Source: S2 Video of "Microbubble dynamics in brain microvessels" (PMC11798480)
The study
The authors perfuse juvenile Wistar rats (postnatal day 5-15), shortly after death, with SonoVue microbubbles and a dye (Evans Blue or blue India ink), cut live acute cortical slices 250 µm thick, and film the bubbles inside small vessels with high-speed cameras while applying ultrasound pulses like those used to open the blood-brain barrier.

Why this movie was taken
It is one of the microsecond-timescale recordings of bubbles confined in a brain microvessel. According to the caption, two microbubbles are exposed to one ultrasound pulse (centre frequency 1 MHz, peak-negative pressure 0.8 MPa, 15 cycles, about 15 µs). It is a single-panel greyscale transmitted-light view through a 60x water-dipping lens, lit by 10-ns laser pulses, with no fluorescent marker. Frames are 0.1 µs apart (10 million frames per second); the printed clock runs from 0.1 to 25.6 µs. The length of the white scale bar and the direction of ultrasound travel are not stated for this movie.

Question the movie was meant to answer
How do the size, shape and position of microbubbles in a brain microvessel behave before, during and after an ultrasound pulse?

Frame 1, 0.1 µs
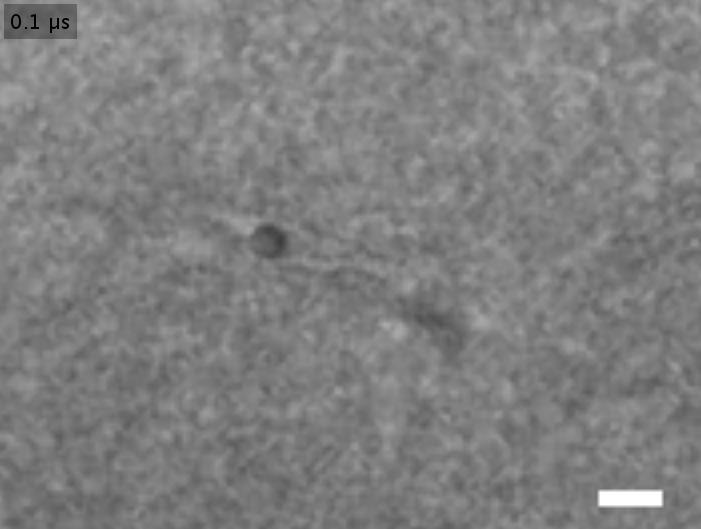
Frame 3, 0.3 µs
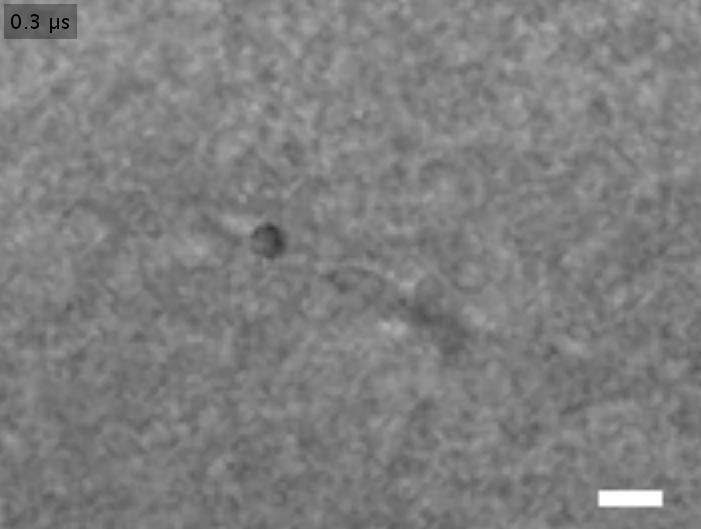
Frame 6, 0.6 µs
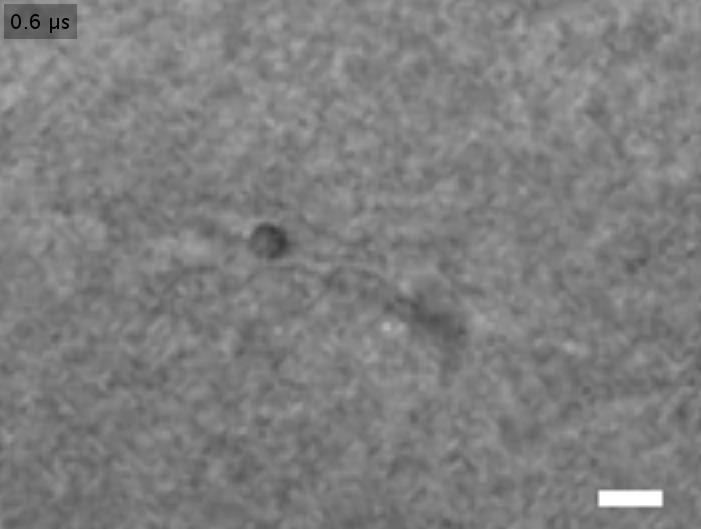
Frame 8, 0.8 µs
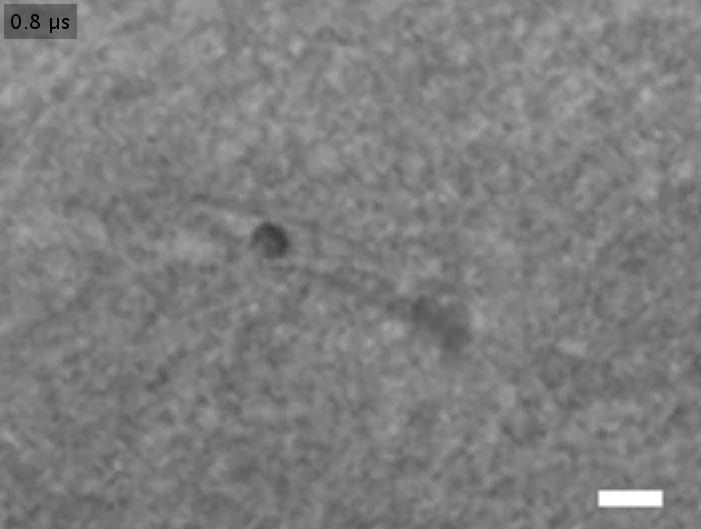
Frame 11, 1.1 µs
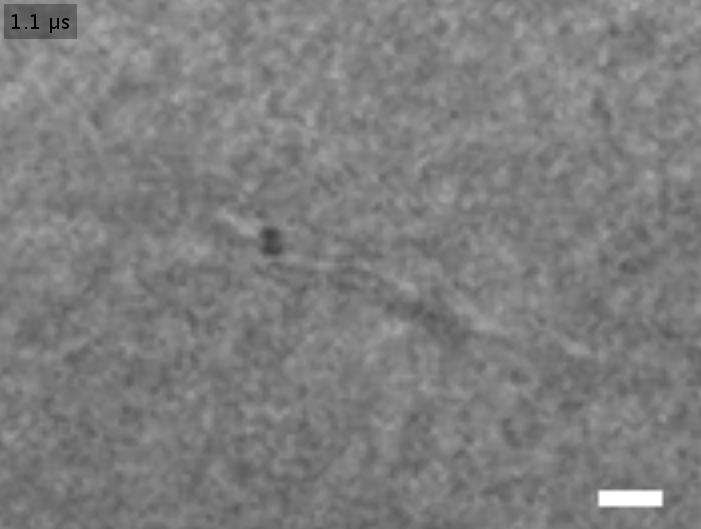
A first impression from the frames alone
The bubble comes out of one pulse about a quarter narrower, without visible fragments. Seen: the resting outline is about three-quarters of its starting diameter from about 17.2 µs and stays so to 25.6 µs, with no satellite bubble nearby. Known: SF6 dissolves slowly, so passive dissolution should be small in microseconds, and driven lipid-coated bubbles can lose gas or shell. Inference: if the bubble stayed spherical and in focus, more than half its volume left during the drive, through enhanced diffusion, shell shedding or fragments below resolution. Stable-looking pulsation would then hide large gas loss, which matters for how many useful cycles a bubble has at the barrier.

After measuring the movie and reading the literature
Brain-vessel bubbles end one ultrasound pulse smaller
In two of two testable recordings, a gas bubble in a brain microvessel is about a fifth narrower after one 15-microsecond ultrasound pulse, but squeezing by a damaged lipid coat could explain part of this, so loss of half its gas is not shown.

What is missing comes first: there is no focus series, no coat label and no unexposed control, so the cause is inferred.

The first reader was right that this bubble ends the pulse smaller. After correcting for the movie's darkening, the azimuthally averaged edge falls from 35.5 to 29.0 pixels and stays there from 17.2 to 25.6 µs. A robust ellipse gives a ratio of 0.86, a blurred-disc model 0.77; the full spread is 0.76-0.90. "Three-quarters" is therefore the low edge, and the visible volume left is roughly 46-64%. Edges are equally sharp before and after, total shadow drops, and simulated blur cannot turn the starting size into the final one. A focus change is unlikely but not excluded. No new dark body appears where one of 0.8-1 µm in focus would show; one candidate spot was a vanished bright halo.

The result holds in two of two testable movies. In S1 an elongated 8.8 x 5.7 µm bubble ends nearly round at 5.5 x 5.3 µm. S3 is confounded by coalescence, and S7 has no rest state.

The cause is less certain. A resting lipid coat can hold surface tension near zero. If the pulse breaks it, tension returns and squeezes the gas at once; this alone could narrow the bubble to 0.85-0.86 with no gas leaving. At a ratio of 0.77 about a quarter of the gas must also go; at 0.86 none need go. True loss could thus be anything from almost nothing to about half. Coat disruption plus partial gas loss is my preferred reading. Rounding in S1 fits it; S2 does not round, which counts against it.

The paper never mentions shrinkage. Its Fig 2B plots this bubble, and there the post-pulse size is larger than the pre-pulse size, while the stills look the other way. A fixed grey threshold on the darkening movie reproduces that reversal, although the supplement says thresholds were set per image, so the reason is unproven. The axis values also look like diameters.

Deflation of lipid bubbles after one short burst is known in vitro, with the same two explanations (PMC5501608; PMC7832861). What is left as new is two bubbles inside brain microvessels at 0.8 MPa, and a caution for anyone reusing the published trace. Only open papers could be searched, and Borden 2005 could not be opened.

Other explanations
1. Gas loss alone, up to about half: about 22%. For: model volume ratio 0.46 in S2, prolate volume ratio about 0.55 in S1. Against: requires no tension rise in bubbles driven to about 11 µm.
2. Gas carried off in fragments too small or out of focus: about 8%. For: hourglass collapse in frames 10-12. Against: no dark body where 0.8-1 µm in focus would show; the paper says its hourglass shapes were not associated with fragmentation.
3. Focus or depth shift of an unchanged bubble: about 7%. For: 3 µm displacement; a bright centre appears afterwards. Against: equal edge width and fitted blur, lower total darkness, blur control. Not excluded: diffraction under partly coherent light was not modelled.
4. Brightness or display drift: about 1%. It is real but acts the other way: a fixed grey threshold makes the bubble look larger afterwards.
5. Pre-pulse frames already expanded: about 2%. Frames 1-5 read 35.5, 36, 34.5, 34.5, 36 px, and growth starts near frame 6.

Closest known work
NEAREST, opened: PMC5501608. Ultra-high-speed imaging of single lipid bubbles in one short burst at 0.5-1 MHz, with final/initial diameter; bubbles with irreversible coat hot spots ended significantly smaller, and it proposes gas escape through coat fractures and/or higher tension giving a smaller gas volume. Same effect, same two explanations. Left as new here: SonoVue, inside a brain microvessel, 0.8 MPa (theirs 25-50 kPa, in-house C4F10 bubbles, chamber), two bubbles.
PMC7832861 (opened): lipid bubbles deflate after insonification, more at 150 than 50 kPa, in vitro.
PMC10444774 (opened): one pulsed exposure removes 50-70% of coat lipid from bubbles of 61-150 µm radius; far larger bubbles.
PMC7605868 (passages): in gel channels at 1 MPa bubbles fragment or dissolve within 1 s; cites Borden 2005 and Cox & Thomas 2010, 2013 (not opened).
PMC7250395 (passages): introduction states coat shedding dominates during µs pulses and gas diffusion between them.
PMC10945333 (passages): bubbles in chick-membrane vessels; frame rate too low for radial oscillation.
PMC1388091 (Borden 2005) could not be opened.

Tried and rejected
Raw fixed threshold: post looks larger (27.4 to 29.6 px at grey 93; all five thresholds); rejected because the background darkens about 15%, but it is the one measurement that goes against the finding. High thresholds give weaker shrinkage (0.90 at 0.92 of background). Convex hull of half-depth masks gives 0.86-0.88; the pre bubble's pale left side biases it small. S3: two elongated bubbles of about 20-33 fL against one of about 38-50 fL at the 50% threshold, too threshold-dependent; this does not clearly support gas loss. S7: no rest size to compare. Timing: peak diameters 11.3, 11.4, 11.4, 11.0, 10.6, 11.3, 11.1, 11.4, 11.7, 11.1, 11.3, 11.3, 11.6 µm over cycles 2-14 give no date for the loss. Second S2 bubble: darkness 289 to 182, out of focus over texture, not used. My first range (0.80-0.88) was too narrow; a check widened it.

